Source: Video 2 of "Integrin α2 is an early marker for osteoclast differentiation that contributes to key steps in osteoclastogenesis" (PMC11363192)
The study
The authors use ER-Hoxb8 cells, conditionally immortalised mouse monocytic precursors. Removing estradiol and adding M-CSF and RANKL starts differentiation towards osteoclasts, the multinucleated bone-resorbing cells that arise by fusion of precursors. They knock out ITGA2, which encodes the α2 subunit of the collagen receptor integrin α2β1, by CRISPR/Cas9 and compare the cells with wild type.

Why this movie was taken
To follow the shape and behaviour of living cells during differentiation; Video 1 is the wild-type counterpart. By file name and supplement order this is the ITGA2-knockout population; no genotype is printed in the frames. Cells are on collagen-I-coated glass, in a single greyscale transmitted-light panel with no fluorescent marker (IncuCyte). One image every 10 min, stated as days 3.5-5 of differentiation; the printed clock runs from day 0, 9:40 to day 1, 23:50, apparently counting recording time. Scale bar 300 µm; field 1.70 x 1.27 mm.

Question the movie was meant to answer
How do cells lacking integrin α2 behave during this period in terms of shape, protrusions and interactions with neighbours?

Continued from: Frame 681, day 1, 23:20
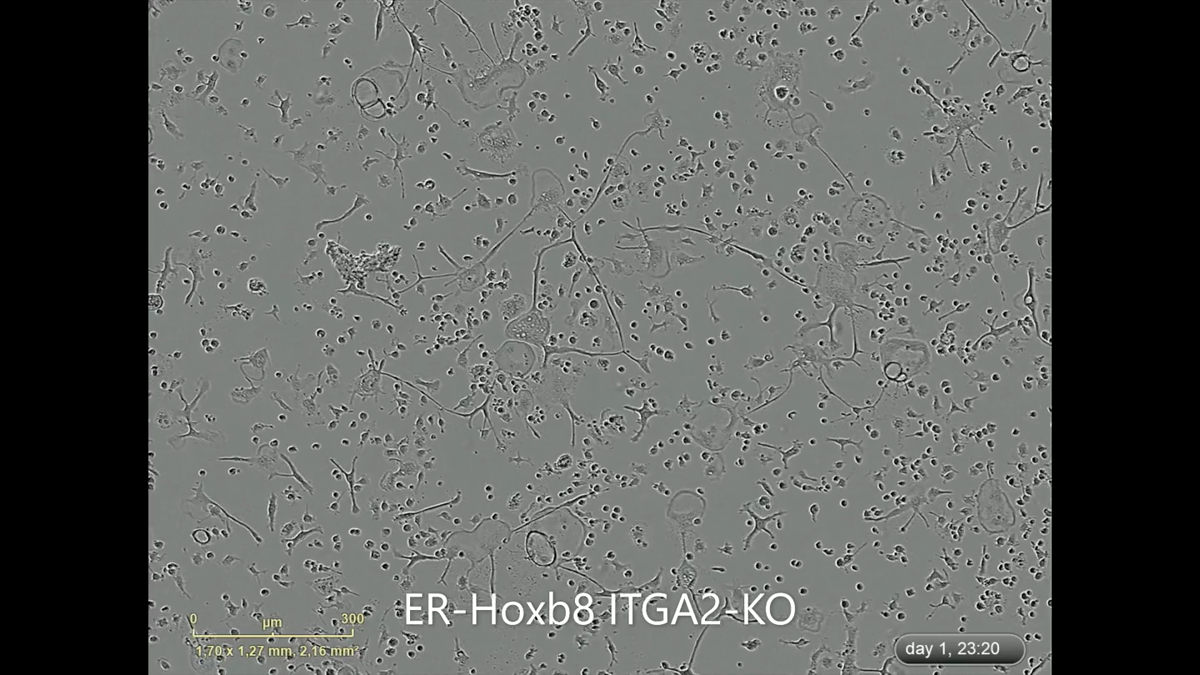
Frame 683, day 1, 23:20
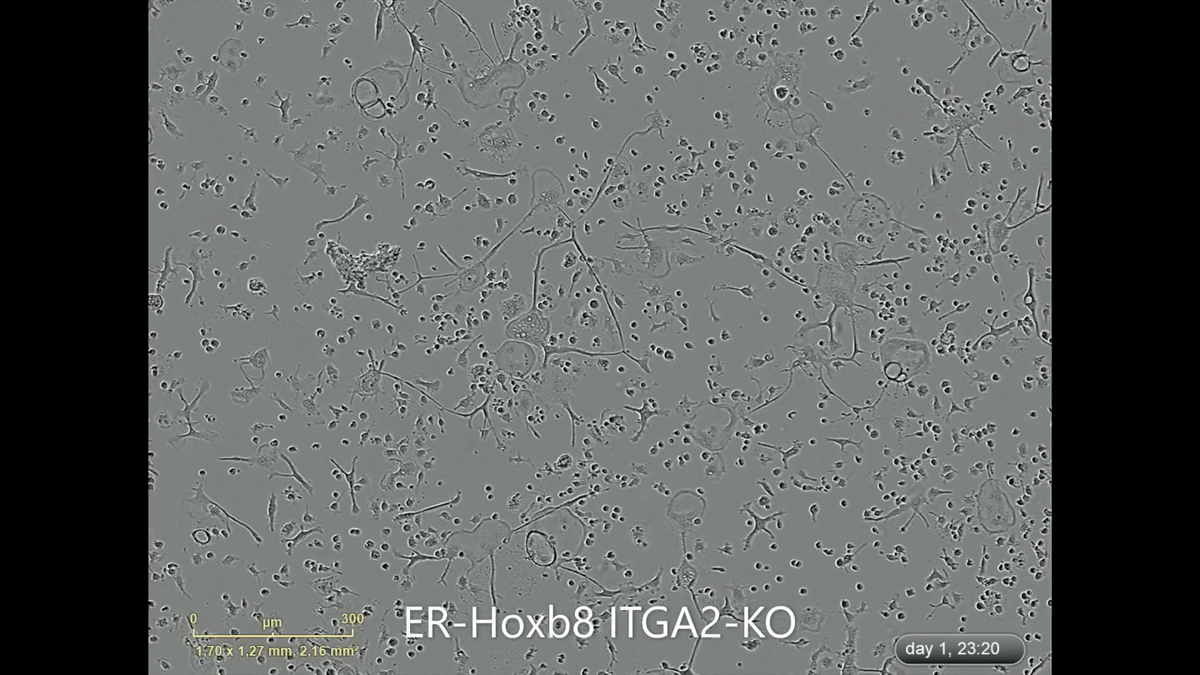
The knockout cells show no change here, because no recording time has passed: the clock still reads day 1, 23:20, and even the small compact cells, which normally reshuffle within ten minutes, keep exactly the same positions. This is a held image in which only the caption moves, so it says nothing about whether sheets, arms or vesicles have become stable.

The held view does show where the cells stand late in the recording. The rounded disc still borders the vesicle-filled body between the hub's two arms, and the other broad sheets nearby mostly keep arms or tails. The knockout cells can therefore spread, touch neighbours and probably merge, but most spread ones remain branched or tethered rather than rounded up as large osteoclasts. Whether loss of α2 causes this needs wild-type cells at the same stage, and nuclei and membranes are not marked.

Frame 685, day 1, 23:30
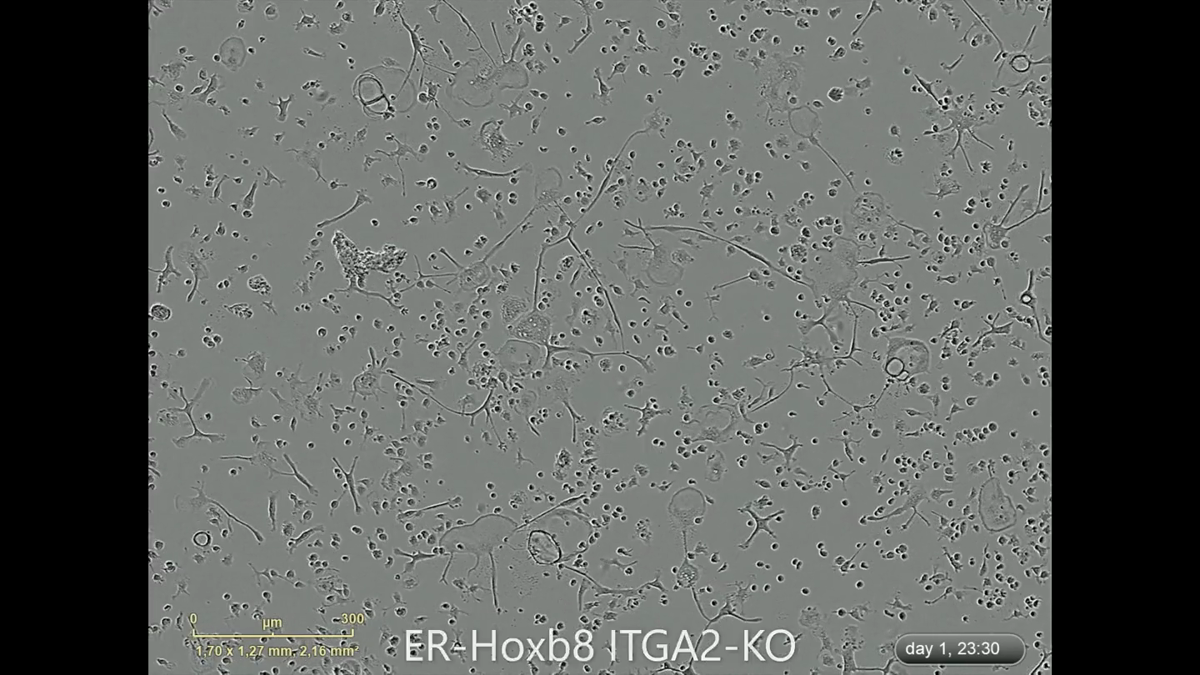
The knockout cells are redistributing their spreading edges within ten minutes while the longer arms mostly hold. Right of the field's centre, two linked spread bodies of the large cell come together: at 23:20 an upper body with a side arm and a lower sheet are still distinct, and by 23:30 they look like one irregular sheet that has drawn up its lower margin. These bodies had stayed joined by an arm for hours, so contraction along a kept link may have reunited them. Near the lower edge, the broad bilobed sheet evens into a smoother arch above its persistent arms.

Other edges change less or pull in. The rounded disc beside the vesicle-filled body widens by under 10 µm, the detached neighbour's irregular sheet becomes a smaller rounded one, and the granular, pulsing cell near the top contracts. Local differences in contraction and adhesion could explain these opposite responses. The aggregate tilts again, with its lower contact seemingly kept, which fits loose attachment. The large vesicle near the lower edge stays intact, but whether it is a vacuole or a trapped dying cell remains open.

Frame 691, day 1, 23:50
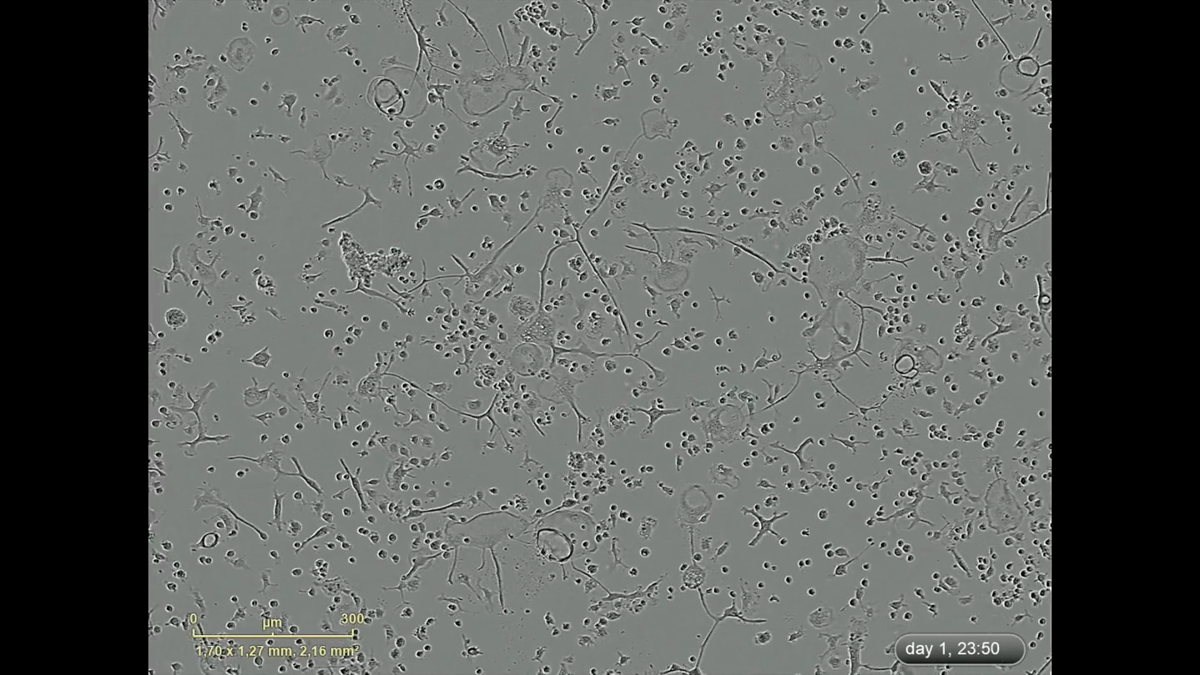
The knockout cells end the recording still swapping spreading for contraction, but one large cell consolidates. Right of centre, the bodies that came together at 23:30 now lie under one smooth rim, about 100 by 120 µm, at 23:40 and 23:50, with the long process and side arms still attached. A reunion of linked bodies or a completed fusion would both look like this. The disc beside the vesicle-filled body narrows to roughly 60 µm. The detached neighbour opens a broader rounded sheet at 23:40, then draws it in by 23:50, and the pulsing cell near the top spreads until it meets a curved spindle.

At lower right, the broad sheet beside a vesicle retracts while the vesicle stays intact at its margin, so the cell is holding it; a vacuole or an attached swollen body remain possible.

These cells can therefore spread, protrude, touch and probably fuse without α2, but most remain branched or tethered. In the wild-type recording of the same hours, at similar cell density, the field carries only about a third as much straight, thin process, so the long-process habit probably does depend on α2. One field of each genotype cannot exclude other differences between the cultures.

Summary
Mouse monocytic precursors, released from the Hoxb8 block and given M-CSF and RANKL, normally adhere, migrate, touch, fuse and spread into osteoclasts. Here, cells without the collagen-receptor subunit α2 kept adhering, moving and touching. At day 0, 9:40 most were compact, with some spindles and a few large, branched cells. By 15:50 large cells had met in an assembly about 320 µm long, and a network of long processes followed. Some linked cells then appeared to merge: boundaries vanished inside one common rim at day 1, 4:50-5:20 (about 130 µm wide), 8:10-8:30 (about 190 µm) and 11:40-11:50, with further probable mergers to 23:40. Other links failed: a straight bridge snapped by 16:20, and an apparent 550 µm chain completed at 21:00 had separated by 21:20. Actin-driven protrusion working against contraction and stepwise release of rear adhesions probably explains the constant remodelling. Larger sheets became more common late, yet at 23:50 most still had arms or tails and many cells remained compact.

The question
Knockout cells form spindles, branched bodies and long processes that often connect two or more cells, and their sheets usually stay tethered. Edges often collapse within tens of minutes, while arms can last for hours. Contacts have two outcomes: many let go, and some end in a shared rim, which makes fusion likely although nuclei and membranes are unmarked. The connecting processes resemble tunnelling nanotubes, which osteoclast precursors form abundantly before fusion and which may bring partners together (PMC8429379); their continuity is not tested here. Against the wild-type movie at the same clock times, straight, thin processes total about three times more length per field late on (roughly 1,450-1,700 versus 490 µm), when compact-cell numbers are similar. α2 is therefore not required for adhesion, spreading, contact or probable fusion here, but its loss goes with more and longer protrusions. Whether it slows or reduces fusion is not settled by one field of each.

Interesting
Giant vesicles: phase-bright vesicles, tens of micrometres wide, swell from a vesicle-rich cell centre by day 1, 13:40-14:00 and persist to the end at upper left. At lower right they vanish by 19:20 and re-form at the same place by 20:20, which favours vacuoles in living cells over corpses or detached blebs, without proving it. Membrane dye, fluid-phase dextran and a death marker, imaged in confocal stacks, would separate these.

Pulsed spreading: one many-armed cell near the top alternated between disc and compact form, often every 40 minutes or so from day 1, 7:50, with a pause from about 18:10 to 21:10. This could mean that contraction repeatedly overcomes edge adhesion. I am confident of the pulses but not their cause. LifeAct imaging with myosin inhibition, restored α2 and wild-type controls would test it.

Tense links: bridges straightened and kinked, and one thinned and snapped along its length with both stubs drawing back, so pulling may undo contacts before fusion or divide connected cells. In other pairs, bodies kept linked by a process later came together under one rim. What decides between these ends is a guess. Laser cutting would test tension, and mixed cytoplasmic labels with nuclear and membrane markers would test continuity.

